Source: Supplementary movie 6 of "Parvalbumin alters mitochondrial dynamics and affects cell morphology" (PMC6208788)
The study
The authors use MDCK cells, a dog kidney epithelial line, to ask how the calcium-binding protein parvalbumin relates to mitochondria, cell shape and cell movement. They compare three lines: control cells without detectable parvalbumin, cells made to express parvalbumin stably, and cells derived from that expressing line in which a short-hairpin RNA constantly lowers parvalbumin (shPV/PV-MDCK).

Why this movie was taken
It is one of three matching movies, one per line, and shows the shPV/PV-MDCK line. Cells were seeded in a 96-well plate and filmed from immediately after seeding in an IncuCyte live-cell imaging system with a 20× objective. The image is transmitted light (the paper calls it both brightfield and phase contrast), in grey, with no fluorescent marker. There is a single panel, one frame every 5 min for 2 h, with a printed clock in hours. Scale bar 50 µm.

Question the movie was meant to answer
What do the shape, size and position of a cell of this line do during the first 2 h after seeding?

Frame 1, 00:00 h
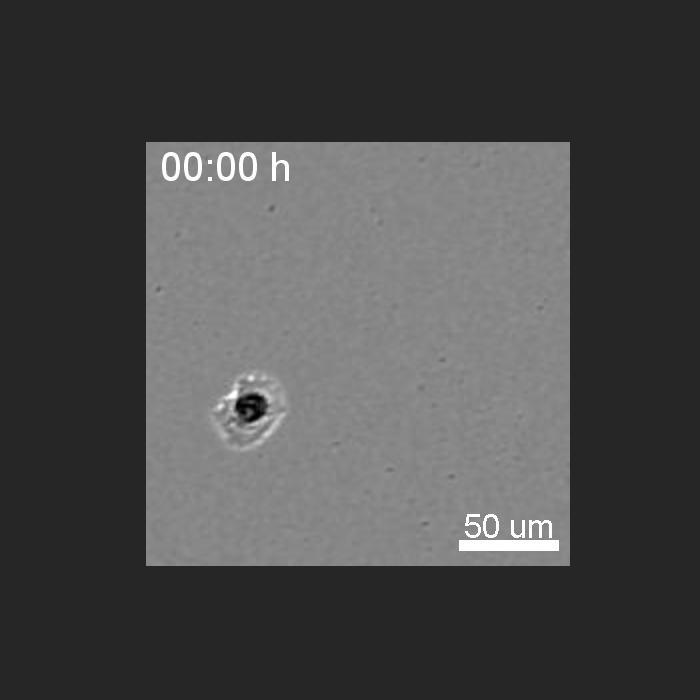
A single MDCK cell is settling on the culture plastic and has already begun to spread, with no neighbours in view to form junctions with. In epithelial cells generally, integrins bind matrix and serum proteins on the substrate, Arp2/3-branched actin under Rac control pushes out a thin lamella, and myosin II tension balances that outward push. If the push becomes stronger on one side, the cell polarises and crawls. Calcium tunes this balance through myosin light-chain kinase, calpain and adhesion turnover, and mitochondria supply ATP and take up calcium. Parvalbumin is a slow cytosolic calcium buffer, so a cell expressing it may spread and move differently. In this line the shRNA lowers parvalbumin, and the movie tests how such a cell spreads and moves; one cell alone cannot show whether the knockdown reverses the effect.

The cell has passed the floating-sphere stage: a compact, optically dense body about 16 µm wide, probably the still-thick region around the nucleus, sits within a flatter skirt that brings the cell to roughly 35–40 µm across. The skirt surrounds the body on nearly all sides, which suggests fairly isotropic spreading without a clear front. Its bright, irregular rim, notched on one side with small bright knobs, probably marks ruffles or blebs, which still images cannot separate.

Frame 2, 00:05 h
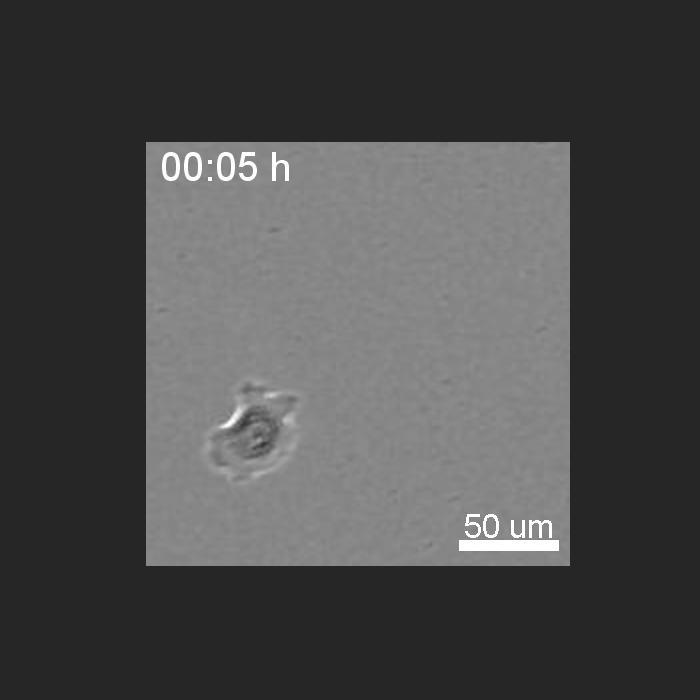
The cell is still spreading fast, and the lamella is starting to become uneven. Measured against the substrate, most of its margin has moved out about 5 µm in 5 min, bringing the cell to roughly 47–50 µm across. About 1 µm/min is a plausible net rate for actin-driven protrusion with new integrin adhesions holding each advance. The cell's apparent displacement is mostly a field shift, since the background specks move with it; its body has moved only about 2 µm, so it is spreading, not crawling.

The dense body has become broader and paler, as expected if the rounded cell is flattening, although a focus change may exaggerate this. The notch persists as a smooth concave edge between two lobes that have extended. Probably adhesions anchor the lobes while actomyosin tension holds the edge between them. Angular projections near the notch suggest local bursts of protrusion, but growth on opposite sides shows no settled front yet.

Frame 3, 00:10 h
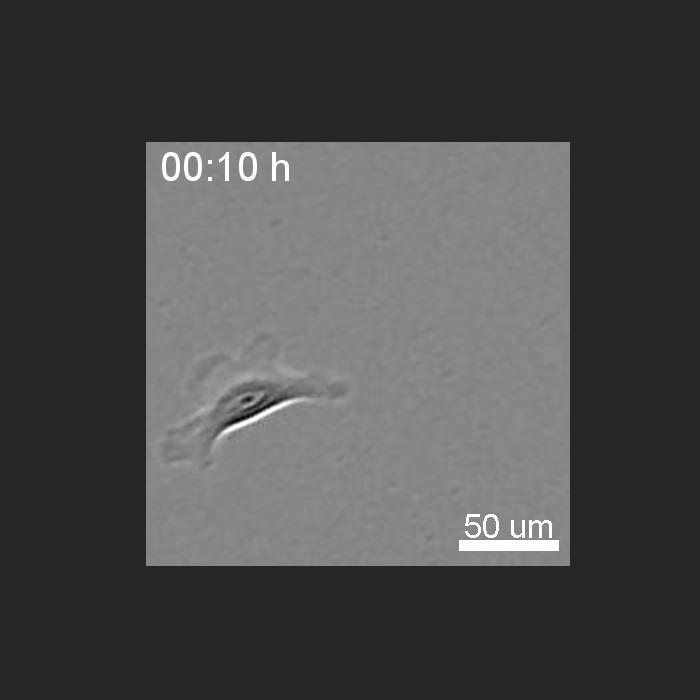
The cell has broken symmetry and started to crawl. Corrected for field drift, its body has moved about 14 µm toward the side that carried the notch, so that side, which I read as held back by tension, has become the front. Two thin, scalloped lamellae now reach 20 µm or more beyond the old margin there, while the opposite skirt has withdrawn about 20 µm, leaving a smooth, concave, bright rear edge.

Flat arms at both ends stretch the cell to roughly 95–100 µm. Probably Rac-driven actin growth extends the front and arms, while RhoA and myosin II pull in the rear, whose adhesions must have let go; the arms' adhesions would hold the arched edge taut. The body is now a narrow spindle around an oval that is probably the nucleus with a nucleolus.

Edge speeds of 4–6 µm/min are fast for an epithelial cell, and one frame pair cannot show whether front or rear moved first.

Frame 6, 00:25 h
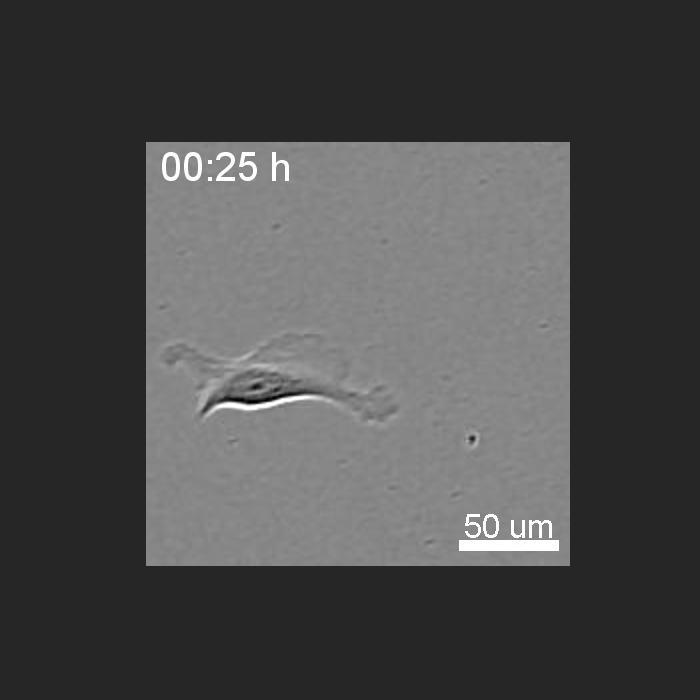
The cell keeps its front but swaps anchors: one of its two end arms lets go while a new arm grows from the front. The losing arm first narrows from a broad lobe to a thin, dense tail, then its tip recoils about 25 µm within the last 5 min. The drift-corrected nucleus barely moves at first, then speeds up, covering about 10 µm in total and most of it as the tail shortens. This order suggests that tail adhesions were a brake until myosin II tension, perhaps helped by calcium-dependent calpain, broke them.

Meanwhile, one front lamella stretches into a narrow arm and the other broadens into a thin fan that gains little ground forward. The opposite end arm grows about 25 µm and develops a ragged, probably ruffling tip, so the cell now spans about 120 µm. The rear edge bulges beneath the nucleus, consistent with redistributed tension. The earlier 14 µm jump in 5 min was a burst, not a sustained speed.

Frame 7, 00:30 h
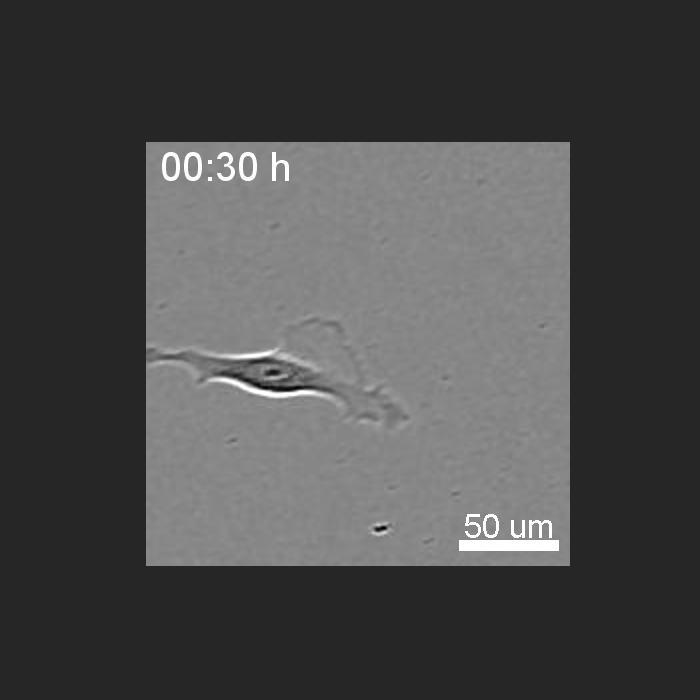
With the old tail released, the cell now moves quickly and becomes a tense, two-ended spindle. The nucleus travels about 10 µm in 5 min, roughly as far as in the previous 15 min, with almost no field drift. The tail shrinks to a small spur, its point carried another 19 µm or so toward the body. This supports the idea that its adhesions had been a brake.

The thin fan, nearly stalled before, advances about 8–10 µm, while its base withdraws from the side nearer the newer arm. That stretch becomes a smooth, bright concave edge opposite the similar rear edge, probably because lamella was lost there and actomyosin tension now acts along both flanks.

The newer arm thins and runs out of view, so the cell spans at least 130 µm. The nucleus is moving away from it, toward the fan and the opposite arm, whose ragged tip gains about 7 µm. The newer arm may therefore be turning into the next tail, but its hidden tip could still be protruding.

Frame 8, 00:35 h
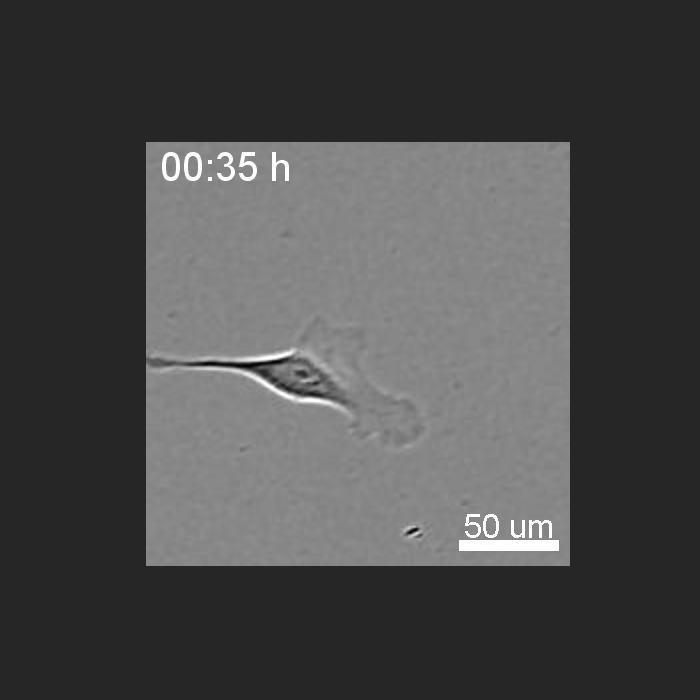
The cell is settling into a front–tail organisation, and the newer arm now looks like its tail. The arm has collapsed from a flat, tapering process into a dense cord about 3 µm thick, and the old-tail spur has been absorbed into its smooth side. Probably its lamella has stopped protruding and myosin II tension stretches it between the advancing body and adhesions out of view. The visible cell spans about 140 µm.

Corrected for a field shift of about 7 µm, the nucleus moves another 10 µm away from this tail, sustaining 2 µm/min over two intervals. The body becomes a wedge opening toward the front, so the tail does not yet seem to brake it.

At the front, the ragged arm tip broadens into a rounded lamella, gaining about 3–7 µm. The fan pushes out two corners by about 5 µm, while its margin facing that lamella withdraws similarly and turns concave. The two protrusions may be competing for actin, Rac activity or membrane, with no winner yet.

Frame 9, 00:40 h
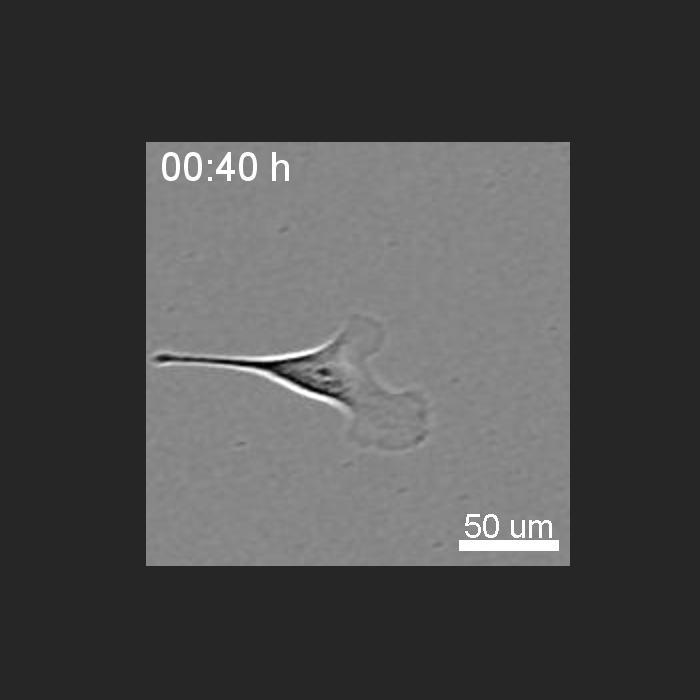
The cell now crawls with a clear front and tail, and the newer arm can be called a tail: its tip has come into view as a dense, blunt knob with no lamella, drawn at least 4–5 µm toward the body. That argues against the hidden tip still protruding. Its adhesions are probably slipping or peeling slowly rather than snapping like the first tail's. The nucleus, corrected for a small field shift, moves about 12 µm forward, so the tail stretches but still does not slow the cell.

At the front, the fan's trailing corner withdraws roughly 20 µm while its leading corner advances about 11 µm, leaving one rounded lobe. The larger lamella fills in and broadens with only about 3 µm of forward gain. Both lobes persist, so competition between them looks less likely. The smooth arc between them and the concave flanks suggest actomyosin tension slung between adhesions at both lobes and the tail, shaping the body into a trumpet.

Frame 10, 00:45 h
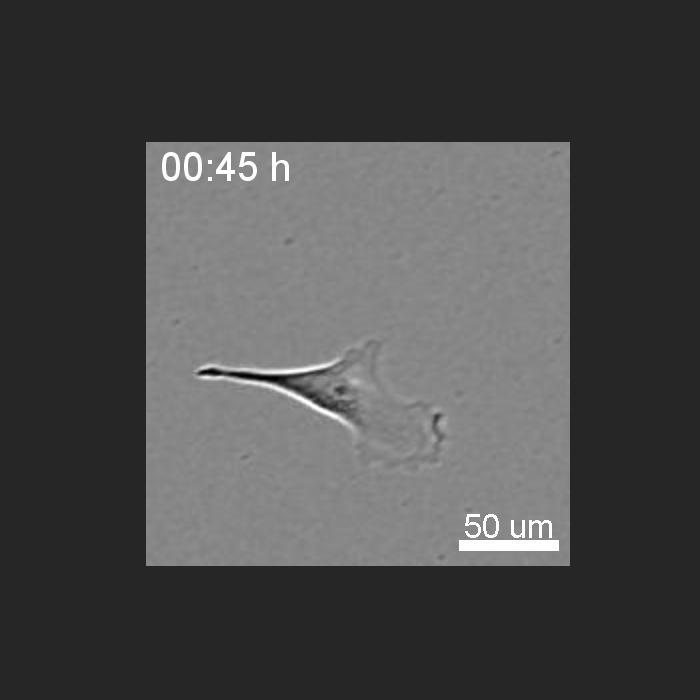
The cell is now hauling in its second tail, and its front is consolidating around the larger lamella. Corrected for a field shift of about 7 µm, the tail tip moves about 18 µm toward the body, so its adhesions are giving way faster than the slow peeling I proposed. The cord shortens and thickens as its contents are drawn in, probably by myosin II. Its tip ends in a point, so some attachment may remain.

The nucleus slows to about 7 µm in this interval, so tail release did not speed it up this time. That weakens the brake idea as a general rule; traction at the front may be limiting instead.

The smaller lobe shrinks back about 7 µm to a scalloped point, reviving the competition I had discounted. The larger lamella advances about 6 µm, with a dense fold some 15 µm long at its leading edge. This is probably a ruffle, where actin-driven membrane has lifted instead of adhering.

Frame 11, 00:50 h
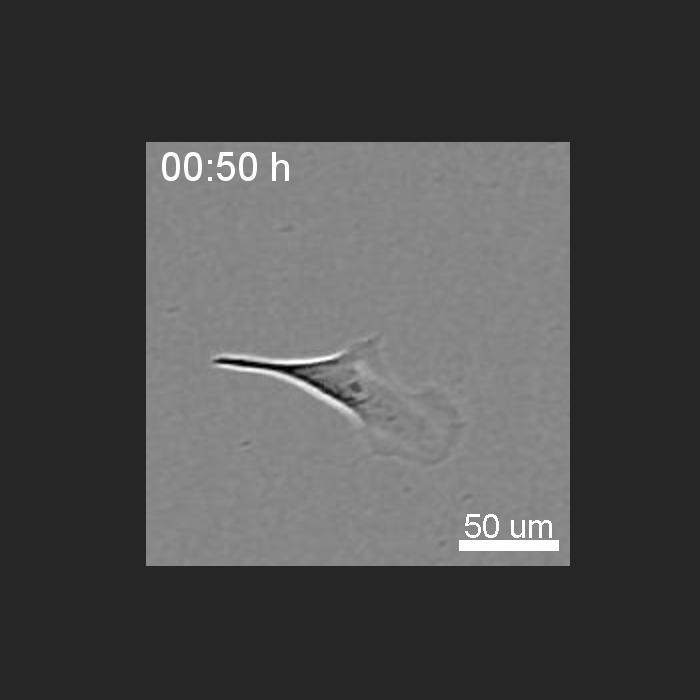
The cell now glides nearly as a unit, with advance at the front matched by retraction at the rear. Corrected for a field shift of about 6 µm, the larger lamella's leading edge gains about 9–10 µm, the nucleus moves a similar distance and the tail tip follows by about 8–9 µm, so the cell keeps its length of nearly 130 µm. The nucleus regains roughly 2 µm/min as the front speeds up and tail recoil slows. That fits traction at the front setting the pace, though one interval cannot prove it.

The dense fold is gone and the margin is smoothly rounded. Probably the ruffle flattened or was resorbed as actin growth again produced adherent lamella, although softer focus may hide small folds.

The smaller lobe narrows to a thin spike, its tip drawn back about 4 µm, favouring the larger lamella as the single front. The tail's blunt swelling has merged into an evenly tapered cord, suggesting its contents are still being drawn forward while residual adhesions slip.

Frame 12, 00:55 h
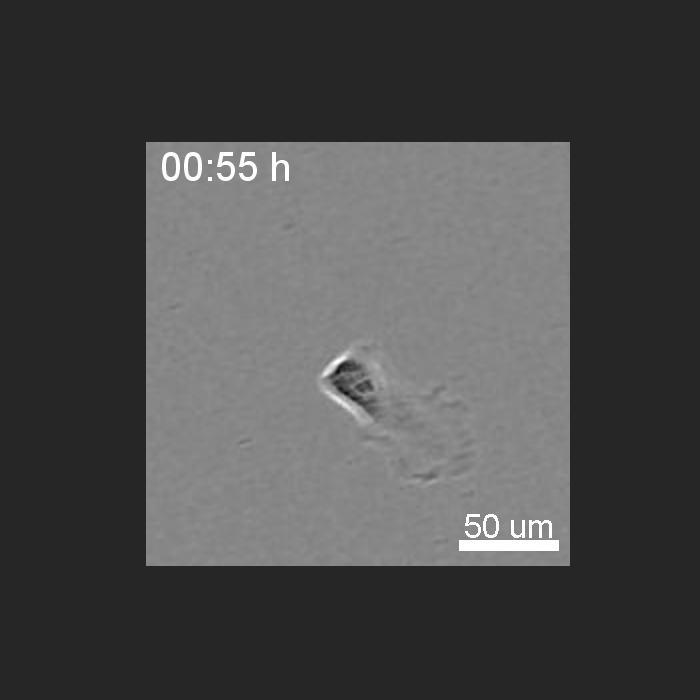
The cell has lost the anchor of its second tail, which has recoiled into the body. Its point, now a blunt, angular rear, has moved about 55 µm in 5 min with little field drift, so the slow slipping I described ended in abrupt release. At 11 µm/min or more, this is probably elastic recoil plus myosin II contraction after the tail's remaining adhesions failed; calpain may have helped. The cell shortens from nearly 130 to about 85 µm, and its body becomes broader and denser, as expected if the tail's contents were pushed into it.

The nucleus advances only about 5 µm, so the tail was not its main brake here. The leading margin still gains roughly 6–7 µm, but its smooth edge breaks into several short, dense folds, probably ruffles. Returned membrane and lower tension may favour them, though this is a guess. The smaller lobe's spike has shortened into a thin skirt beside the rear of the body. That leaves one front, but the skirt may still hold the substrate.

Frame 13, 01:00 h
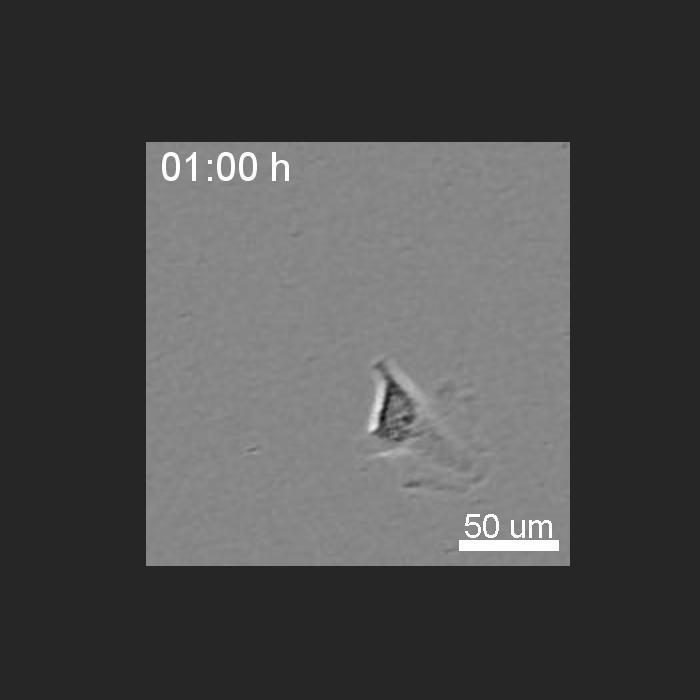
The cell body lurches into its own lamella, pivoting on an attachment that survived the tail's release. Corrected for a field shift of about 6 µm, the dense body moves roughly 17–20 µm toward the front, its largest step so far, although the nucleus is no longer distinct enough to track precisely. The blunt rear sweeps inward by about 25 µm, but the site of the smaller lobe's thin skirt stays nearly fixed and is drawn into a short new tail. This supports the guess that the skirt still held the substrate. Probably myosin II pulls the body forward while this adhesion holds, turning it into a taut triangle.

The leading margin gains only about 3–4 µm at most, with its short folds replaced by a longer one, probably a ruffle. This interval is therefore mainly body and rear catching up. The flank facing the new tail straightens, leaving faint patches outside that may be thin lamella or residual membrane.

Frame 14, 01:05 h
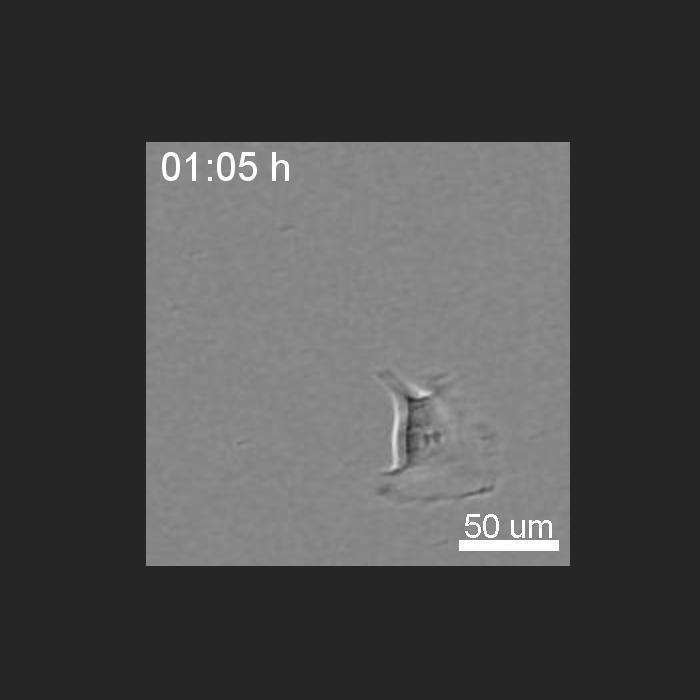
The cell re-spreads into a broad fan while its body continues into its lamella. Corrected for a field shift of about 6 µm, the dense body moves roughly 20 µm, matching the previous step. It becomes paler and broader, as expected if the bunched cytoplasm flattens, with dark spots that may be nucleoli. The leading margin gains about 8–10 µm and widens from roughly 40 to 55 µm, so front growth has resumed, probably through renewed Rac/Arp2/3 activity.

The flank that was straight is now bordered by thin lamella with small ruffles. The faint patches outside it stay nearly fixed to the substrate, and a taut concave edge now runs to them. That favours attached lamella over discarded membrane.

The short tail still persists, but its tip slips about 11 µm, so its adhesion is yielding gradually. The other rear corner sweeps about 25 µm inward, leaving a long, smooth rear edge probably tensed by actomyosin.

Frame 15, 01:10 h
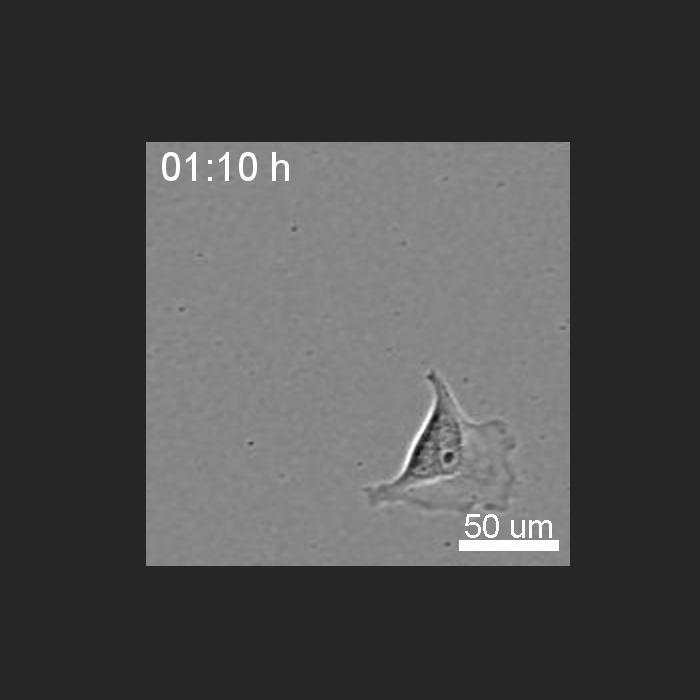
The cell is turning: the lamella on its former flank now joins the old leading margin in one broad front. Corrected for a field shift of about 4 µm, the flank's outer margin gains roughly 7 µm and the corner between the two about 10 µm, while the old leading margin gains only about 5 µm. Probably Rac/Arp2/3 activity has spread along the scalloped flank. Sharper focus makes the lamella look more continuous, but cannot account for these shifts.

The short tail's tip sweeps about 22 µm toward the flank, twice its previous slip, so its adhesion is failing faster. At the opposite end, the front's trailing corner extends about 11 µm into a ragged arm, perhaps a new anchor. The long rear edge tilts between them, probably under actomyosin tension.

The nucleus, marked by one clear nucleolus, advances roughly 10 µm, if the earlier paired spots were this nucleolus out of focus. One patch of flank lamella near the tail is no longer covered, so not all of it held.

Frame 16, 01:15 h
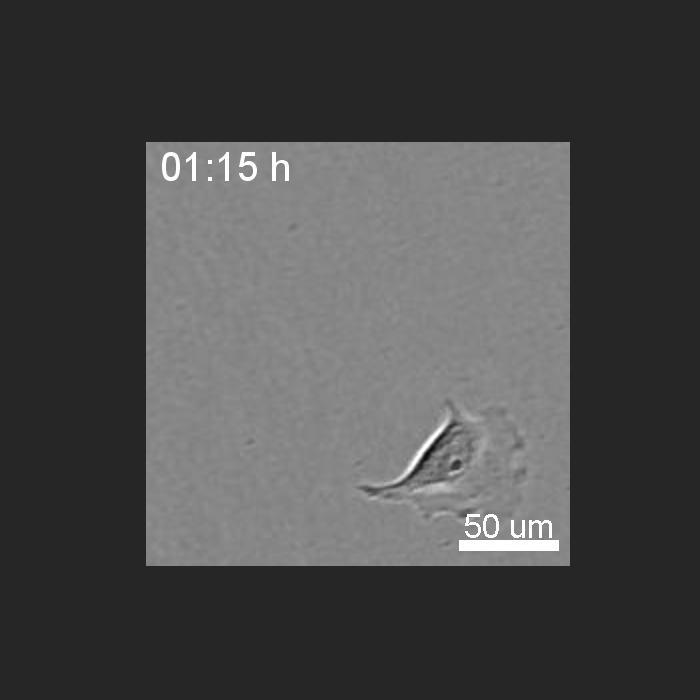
The cell keeps turning as it swaps tails: the short tail is almost drawn in, while the ragged arm at the opposite end becomes the main rear anchor. With field drift under 1 µm, the short tail's tip sweeps about 17 µm toward the body, leaving a small spur. The arm's tip stays within about 3 µm of its old site, but its flat, ragged end narrows to a dense point. This supports my guess that it was a new anchor; probably protrusion has stopped there and myosin II tension is stretching it as the cell moves away.

The long rear edge pivots inward around that arm, still smooth and concave. The flank side of the front gains about 5–7 µm, the old leading margin only 2–3 µm, consistent with Rac/Arp2/3 activity now biased toward the flank, though softer focus blurs both edges. The nucleus, tracked by its nucleolus, slows to about 6 µm. The new anchor may be restraining it, but limited traction at the front would also fit.

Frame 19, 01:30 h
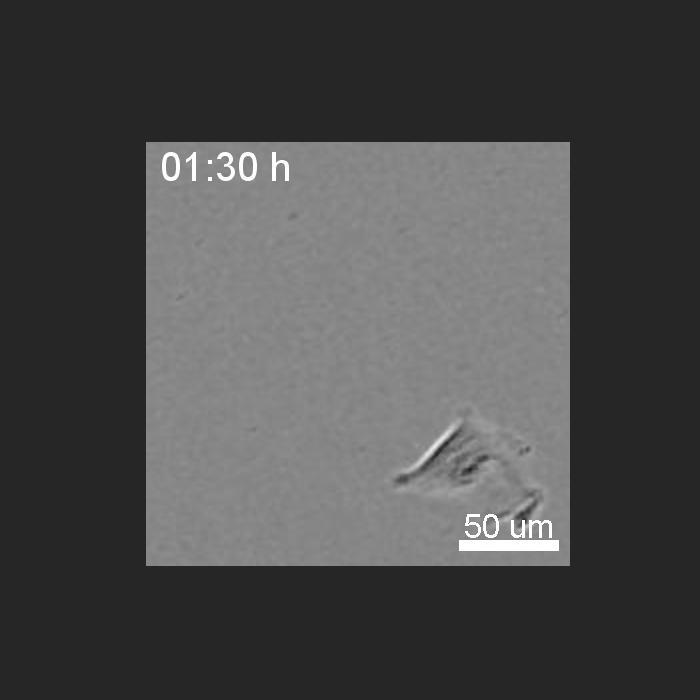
The cell is losing speed as its broad front breaks up into separate points. Corrected for about 6 µm of field drift, the nucleolus moves only about 10 µm in 15 min, or 0.7 µm/min, roughly half its last rate. Meanwhile the new tail's tip slips steadily, about 6 µm every 5 min and 18 µm in all, and loses its thin neck. A yielding anchor with a slowing nucleus argues against the tail as the main brake and favours my alternative, limited front traction.

The front margin first gathers into several dense knobs, then the lamella nearest the tail withdraws. This leaves two outposts: a fading knob on the flank and a dense fold at the far corner, probably a ruffle. A faint concave edge between them reaches back toward the nucleus, suggesting lamella was lost there, though softer focus and the scale label obscure it. Probably Rac/Arp2/3 protrusion is becoming local while myosin II pulls in unsupported lamella. The old spur shortens to a small knob, fainter in this softer focus but still joined to the end of the straight, taut rear edge.

